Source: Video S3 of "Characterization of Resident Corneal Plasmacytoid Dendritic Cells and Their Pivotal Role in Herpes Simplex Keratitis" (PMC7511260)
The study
The authors examine pDCs, a type of immune cell, in the mouse cornea without injury, during sterile inflammation and during herpes simplex virus 1 infection, and test what these cells do in infection.

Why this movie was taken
It is the uninflamed condition in a set of time-lapse movies; the others follow thermal cautery, suture placement or virus inoculation. The mouse is DPE-GFP × RAG-1−/−, in which pDCs selectively express GFP. Green is GFP; blue is corneal collagen (second-harmonic signal), marking the stroma. Multi-photon microscopy; the results call it intravital, while the methods also mention freshly excised corneas. Per the methods, z stacks (3 µm spacing, at least 130 µm deep) were taken every 60 s and shown as maximum-intensity projections. A title card precedes a single gridded view with a 100 µm scale bar, a clock (h:min:s, ending at 0:34:57) and a rainbow bar labelled Time, not explained in the text.

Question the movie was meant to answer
What do the GFP+ cells look like in an uninflamed cornea, and how much, if at all, do they change shape or position over about 35 min?

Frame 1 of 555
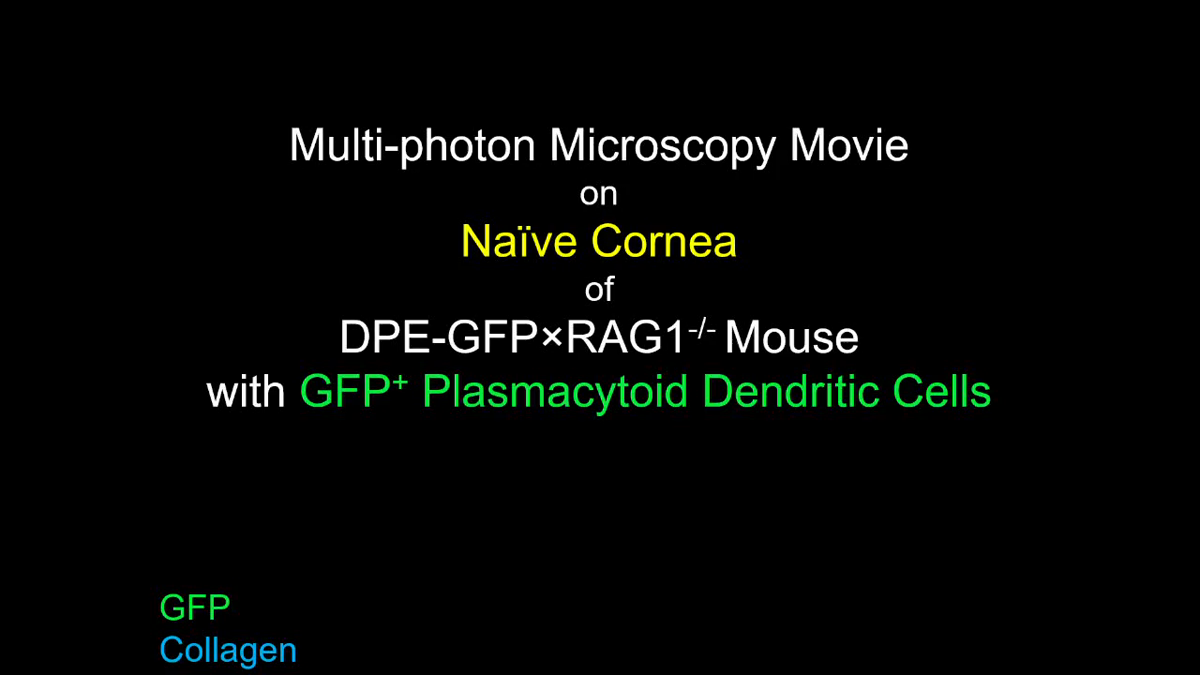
The mouse cornea is a clear, normally avascular tissue: an epithelium over a thick stroma of collagen lamellae with sparse keratocytes, backed by an endothelium. Resident immune cells watch over it, among them the plasmacytoid dendritic cells (pDCs) followed here. In other tissues, pDCs sense viral nucleic acids in their endosomes through TLR7 and TLR9 and answer with large amounts of type I interferon, which puts neighbouring cells into an antiviral state. HSV-1, a DNA virus that infects the cornea, is a natural trigger.

The title card names a naïve DPE-GFP × RAG1−/− cornea. The DPE-GFP reporter is built from Cd4 regulatory elements, which from other work are also active in T cells. Losing RAG-1 blocks antigen-receptor rearrangement, so mature T cells do not form and GFP can be read as pDCs. It also means these pDCs live without T or B cells. Fibrillar collagen gives its own second-harmonic signal, marking the stroma around them.

The recording asks whether unprovoked pDCs hold their place, probe with processes or crawl, giving a baseline for injury and infection. The tissue is stated to be uninflamed, but no cells are shown yet, so their shape, density and motility remain open.

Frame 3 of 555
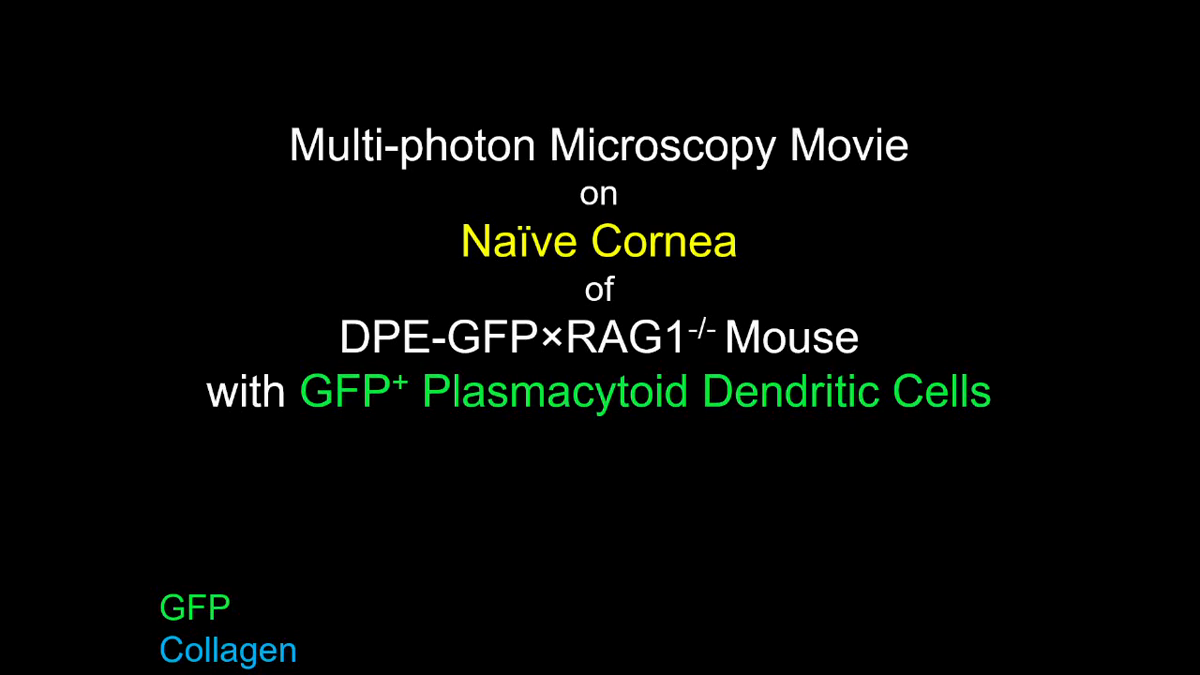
No pDC or stromal collagen has come into view yet: the title card is unchanged, so this interval says nothing about how the cells behave, and their shape, density and motility in the uninflamed cornea remain open.

When the tissue appears, the sampling will limit what can be read from it. With one stack per minute, slow crawling through the stroma and the extension or withdrawal of larger processes should register, while membrane ruffling lasting seconds would be missed. Because each stack is flattened into a projection, a pDC moving between superficial and deep stroma could look stationary, and two cells at different depths could seem to touch.

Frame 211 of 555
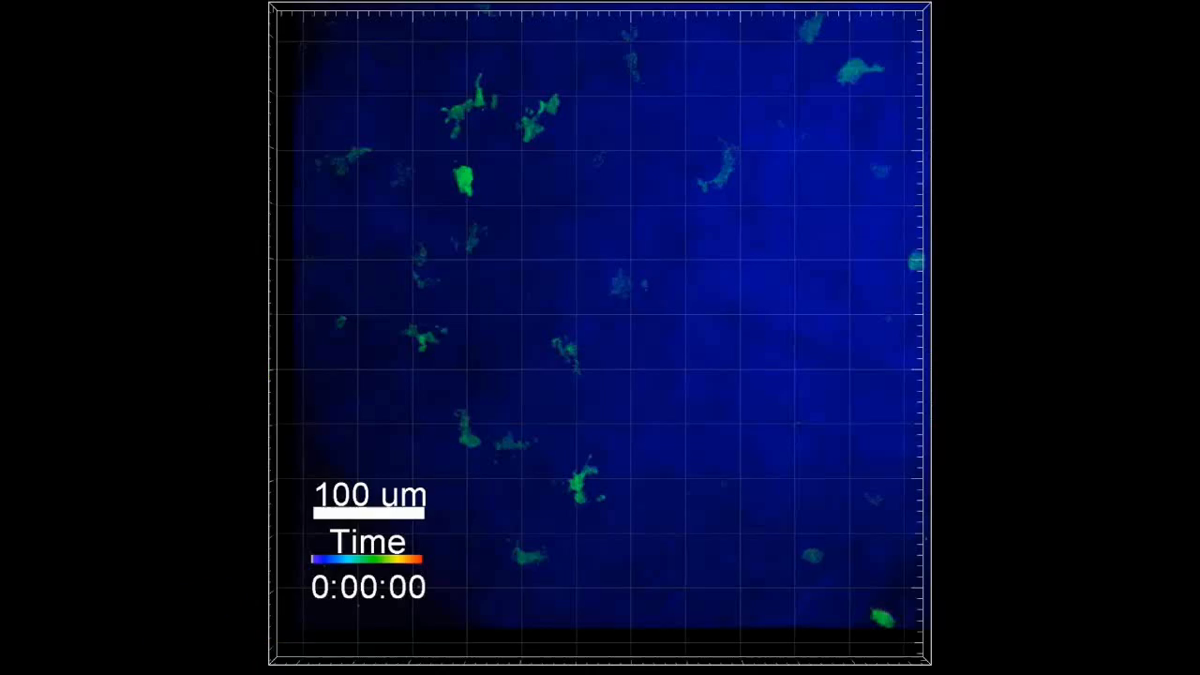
The uninflamed cornea already houses a scattered population of pDCs, so these cells are in place without injury or infection. At clock zero, roughly 20 to 25 GFP+ bodies lie in a field about 0.6 mm wide, mostly separate from one another. Such spacing would suit sentinels sharing out a tissue, though one time point cannot show whether they hold territories.

Their shapes are mixed. Several pDCs are irregular, with short, blunt processes or a curved body up to about 50 µm long, while a few are compact, around 20 to 30 µm. In blood, resting pDCs are typically round; the irregular outlines here probably reflect cells fitting between collagen lamellae or extending protrusions. Some dim cells look broken into pieces, most likely because thin parts fall below detection, and the brightness differences may reflect depth or GFP level rather than activation state.

The stromal collagen signal is diffuse, without resolved fibres to show whether it guides cell orientation. Motility is still untested.

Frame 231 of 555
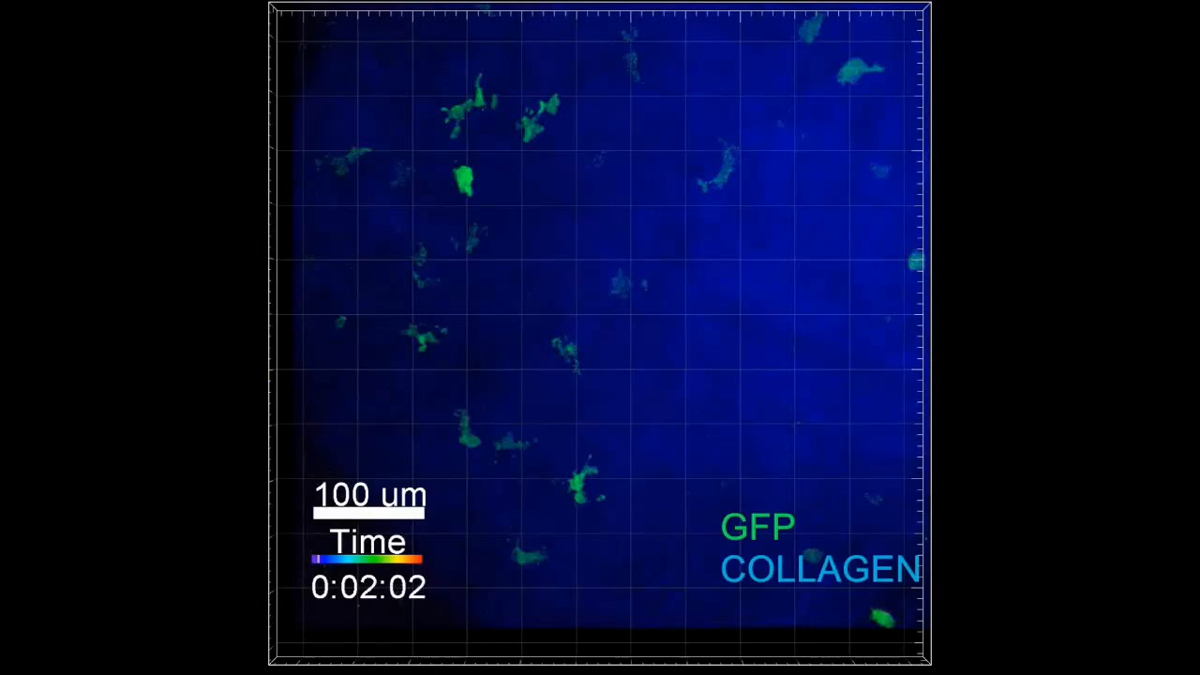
The pDCs cannot be called still yet, because this interval gives no new sample of them. The clock runs from 0:00 to 2:02 in steps of about 24 seconds, but every GFP+ body, each fragment of the dim cells and the collagen background stay identical, as if the opening picture were held while the clock advances. Live cells in a slightly moving tissue, sampled several times, would differ at least in their faint edges.

So crawling, probing and withdrawal all remain untested, and the unchanging fragments cannot help to separate real cell parts from noise.

Other tissues give a scale for what genuine samples should reveal. In uninfected mouse bone marrow, pDCs crawl at about 7 µm per minute, with about 5 µm per minute reported in lymph nodes and 10–15 µm per minute for naive T cells there (PMC9648966). Two minutes of directed movement at pDC speed would carry a cell about 10–14 µm, half a compact body's length, which would be easy to see here. If corneal pDCs are instead sessile, confinement among collagen lamellae would be one possible reason.

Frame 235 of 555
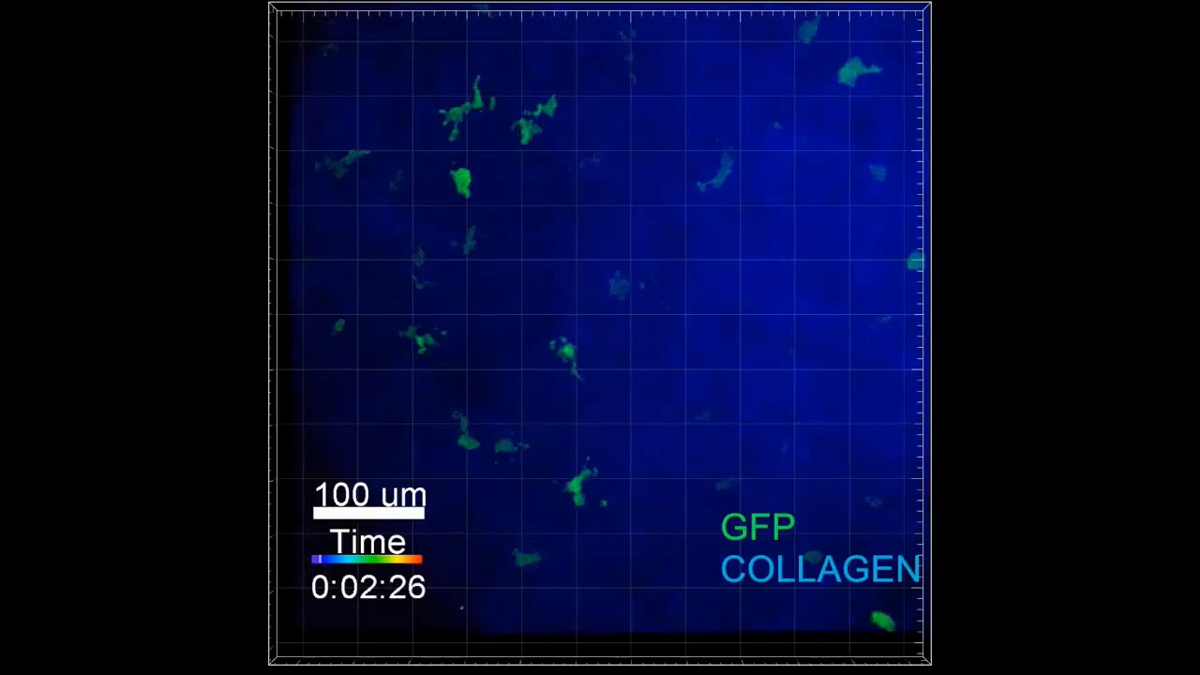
The pDCs show no clear crawling in their first fresh sample: each recognisable body stays beside the same neighbours, and the curved, branched and compact cells keep their basic shapes. Most cells shift together by only a couple of micrometres, which fits slight movement of the cornea better than coordinated migration.

GFP does change cell by cell. One branched pDC near the middle brightens at its body, a faint elongated cell thins and dims, and weak fragments appear in the collagen-rich region. The clock advances by about 24 seconds here, but the tissue had looked identical since clock zero, so the step may cover up to about two and a half minutes of tissue time. That leaves room for minor remodelling of processes, as well as a small change in the depth sampled. Even then, reporter synthesis would be too slow to brighten a cell, and faint fragments are not evidence of arriving cells.

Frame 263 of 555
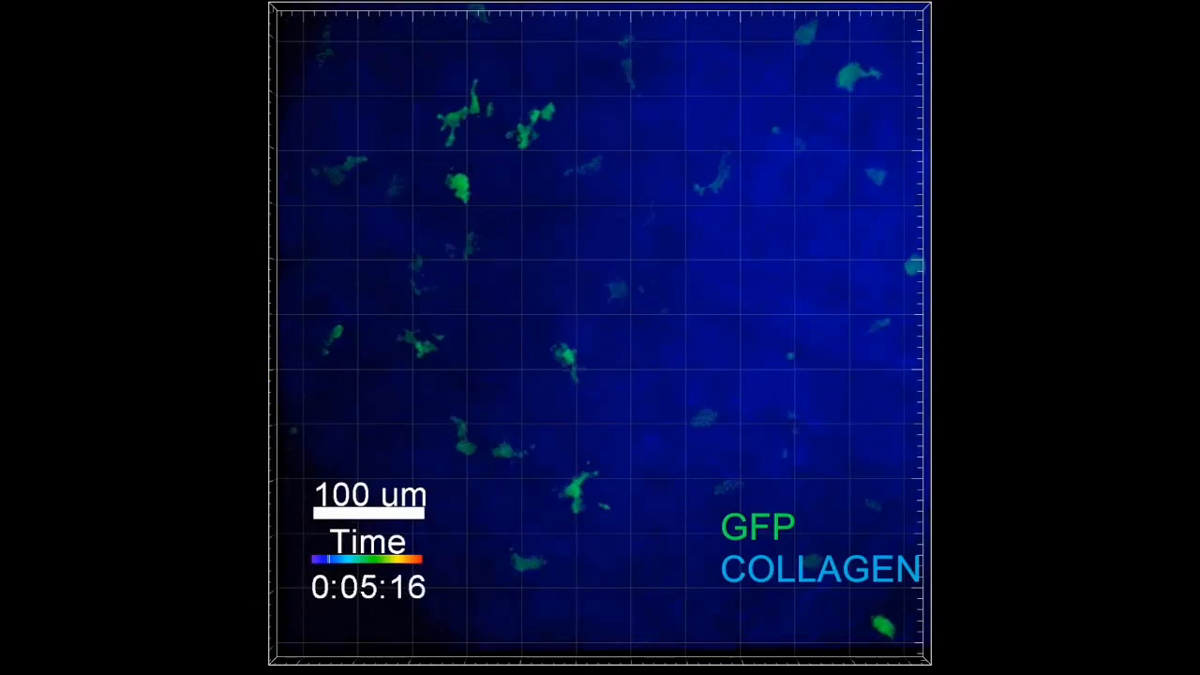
The pDCs remain resident after more than five minutes: the main bodies keep their arrangement, and none clearly crawls past its neighbours. They share a shift of about 4 µm, which fits corneal drift. The straight border of the imaged field moves about four times further, so it is probably the edge of images shifted to compensate for drift, not a tissue edge. Relative to one another, the bodies move no more than a few micrometres, so sustained crawling above about 2 µm per minute now looks unlikely within the imaging plane. That sets them apart from pDCs in uninfected mouse bone marrow, which crawl at about 7 µm per minute (PMC9648966).

The cell edges may be less static. One small, compact pDC at the side where collagen signal is weak gains a thin tail of roughly 15–20 µm that appears within the first minute and persists. A branched cell near the middle also rearranges its small lobes beside a fixed body. These changes could be actin-driven probing in place, but actin is not labelled.

Several faint pDCs become clearer together, including in the collagen-rich region. A depth shift explains this better than simultaneous arrival and could also reveal the tail. My earlier count of 20 to 25 cells was therefore probably a minimum.

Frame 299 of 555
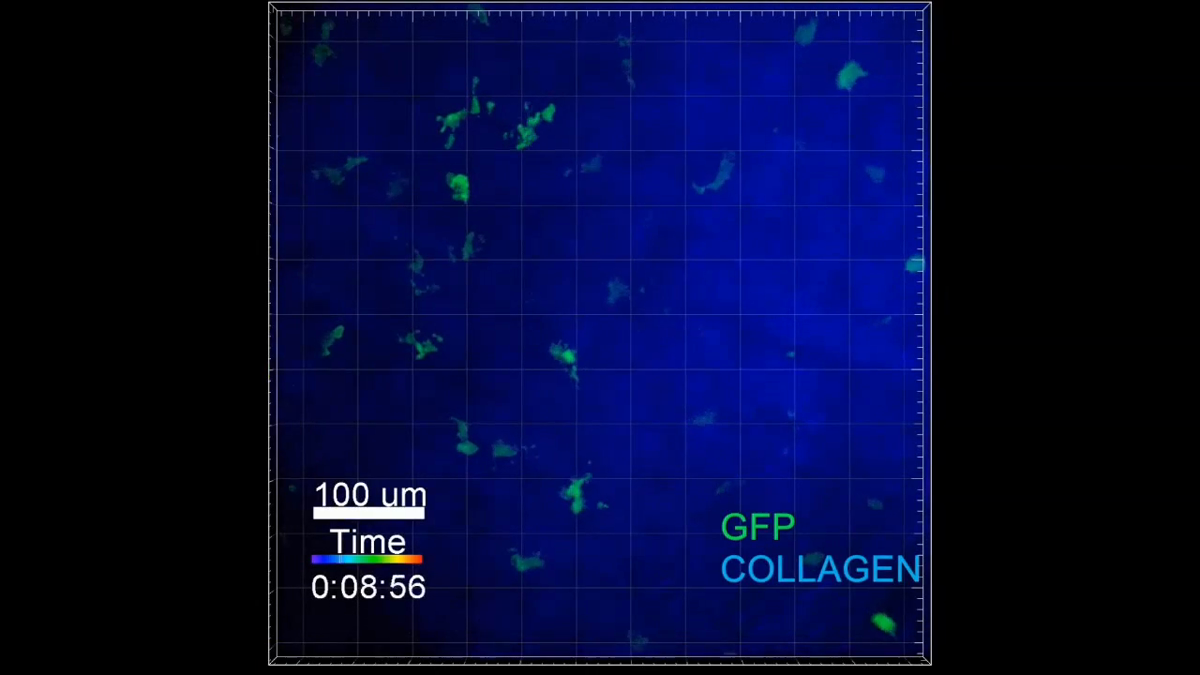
The pDCs still hold their ground at nearly nine minutes, while at least one draws in a process around a fixed body. The clearest case is the broad pDC near the corner of the collagen-rich side: its side process, about 16 µm long at first, shortens steadily from about 5:40, to some 10 µm by 6:55 and a spike of about 4 µm by 8:56. The body keeps its width and brightness throughout, so the withdrawal, at roughly 3 µm per minute, looks more like local actomyosin-driven retraction than loss of the cell from the sampled depth. A branched pDC in the lower middle also shortens one arm. Slow surveillance of nearby matrix and cells is a possible purpose, though neither the machinery nor the purpose is visible.

The compact pDC that gained a tail now has a thicker, more continuous one, supporting the tail as part of that cell.

Several pDCs in the collagen-rich region dim while others at the opposite margin brighten, which a tilt or depth shift probably explains. A faint body that emerges at the lower border is most likely tissue newly uncovered as the imaged field shifts, not an arriving cell.

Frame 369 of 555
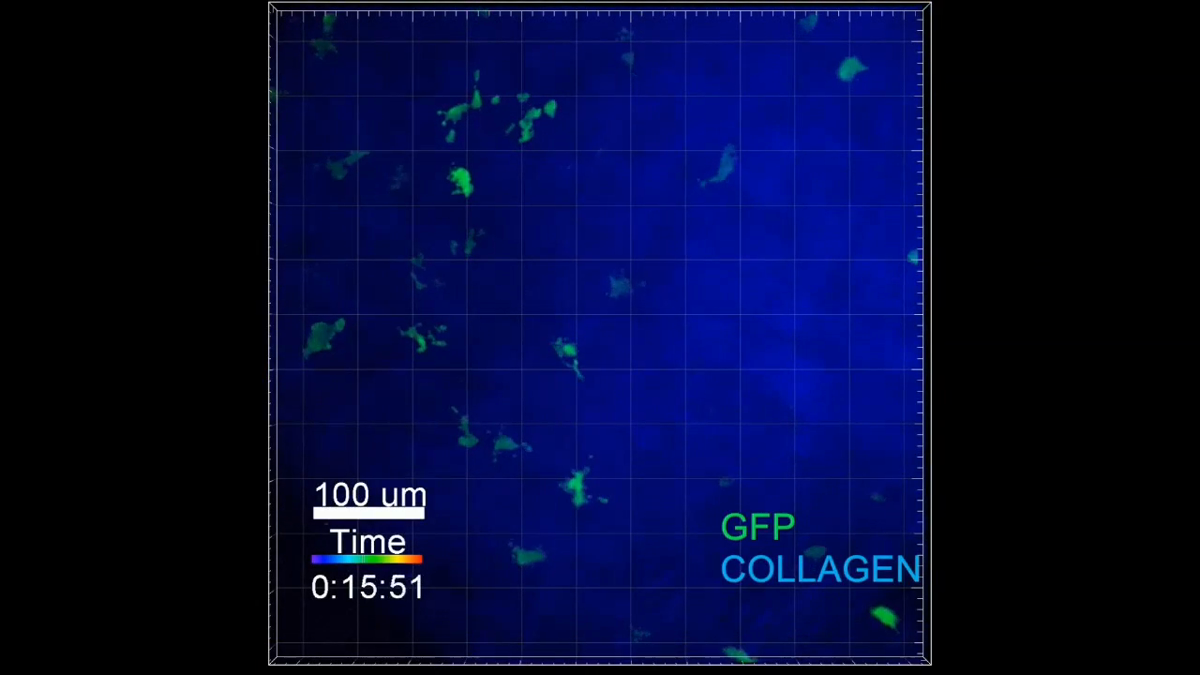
The pDCs remain resident through nearly 16 minutes. Their bodies share a shift of about 6 µm but otherwise keep their arrangement to within a few micrometres, so net crawling in the plane is probably below about 1 µm per minute. The GFP+ body that appears at the lower margin by 12:11 is most likely carried in by this drift, not recruited.

Fine remodelling continues at some edges. The central pDC's trailing process becomes a thin, continuous strand, and the branched cell below it shows more distinct short arms, which would fit slow probing from an anchored body.

The pDC said to have grown a tail broadens to about 40 µm by 10:09, then stays that way. So abrupt a change suggests more of its body entered the sampled depth, so my earlier tail was probably the edge of a larger cell, not a new protrusion. Several faint pDCs among the collagen fade over the same interval, again favouring tilt or depth drift over departure or death.

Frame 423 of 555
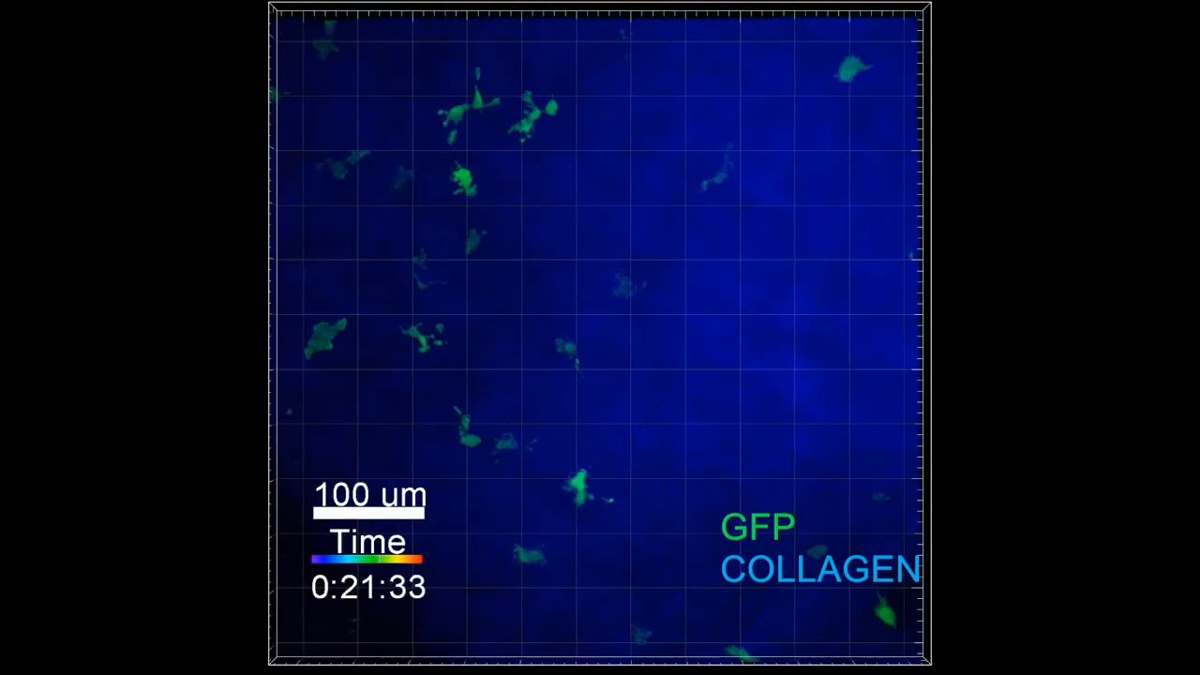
The pDCs stay resident past 21 minutes while some reshape their edges. Their bodies share a drift of about 2–3 µm and keep their relative positions, so there is still no sign of recruitment or patrolling.

The strongest case for active reshaping is the bright pDC in the lower corner of the collagen-rich side. From about 16:15 its smooth oblong body turns angular, and within a minute it puts out a thin projection that lengthens over several samples until about 20:20, then begins to shorten. So gradual a change in a cell that stays in place makes local cytoskeletal rearrangement plausible, though the cell also dims by about a quarter, so a change in sampled depth is not excluded. The bright pDC below the upper cluster meanwhile grows small side lobes at its lower end.

In the upper cluster, separate GFP+ fragments become linked by thin bridges, supporting the reading that many are arms of branched pDCs.

The curved pDC among the collagen loses all but its lower end by 19:30, recovers its full outline by 21:08, then fades in part again. That reversal favours depth fluctuation over retraction, and similar caution applies to the central pDC, whose body and trailing strand fade together.

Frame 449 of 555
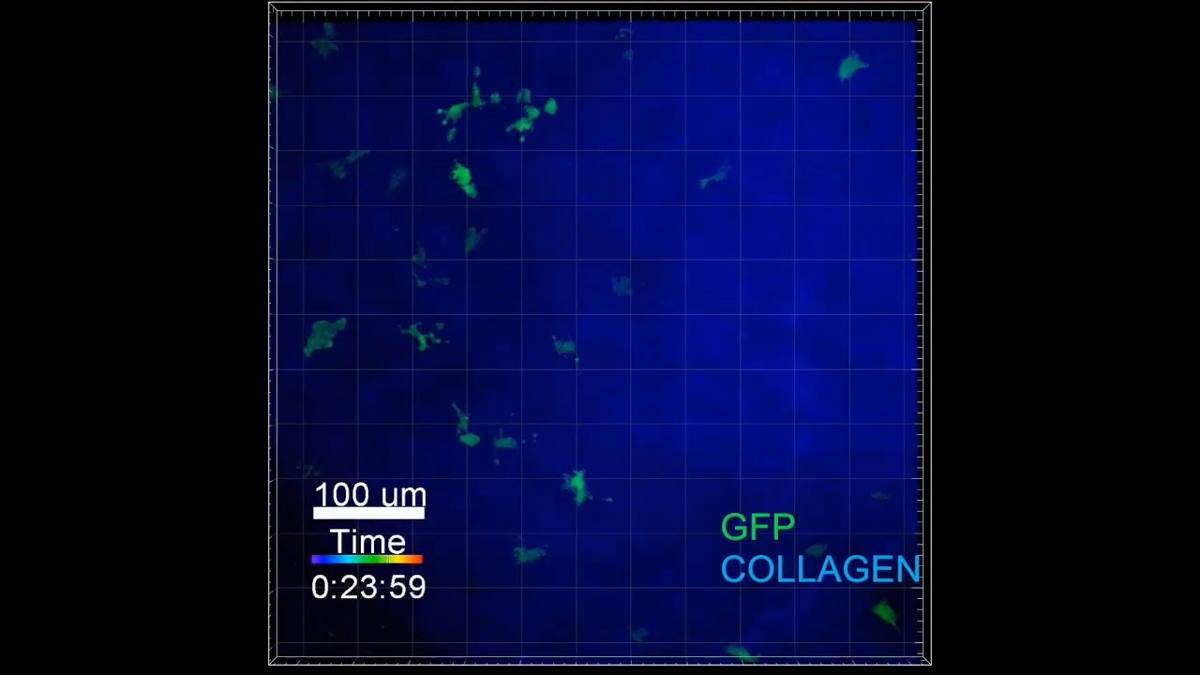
The pDCs remain resident at almost 24 minutes: their bodies keep the same neighbours and shift together by only about 1–3 µm, so nothing indicates migration or recruitment.

The curved pDC among the collagen nearly vanishes at 21:57, regains its full outline by 23:34, then loses its upper half again by 23:59. A cell is unlikely to rebuild the same arm along the same path so often, which strengthens the case for small depth movements. The central pDC likewise brightens, then loses most of its trailing strand. In the upper cluster, the thin bridges fade while the lobes they joined stay in place, so their earlier appearance need not have been growth.

The bright pDC below that cluster is a better candidate for reshaping. It withdraws a side arm by about 22:46 and draws its lower end out, stretching to about 36 µm while the upper body keeps its lobes and place. The steps follow one another at a nearly constant area, which fits one cell shifting its protrusions around an anchored body. The corner pDC loses its thin projection by about 22:20 and keeps dimming, so that projection was transient, whether withdrawn or lost from the sampled depth.

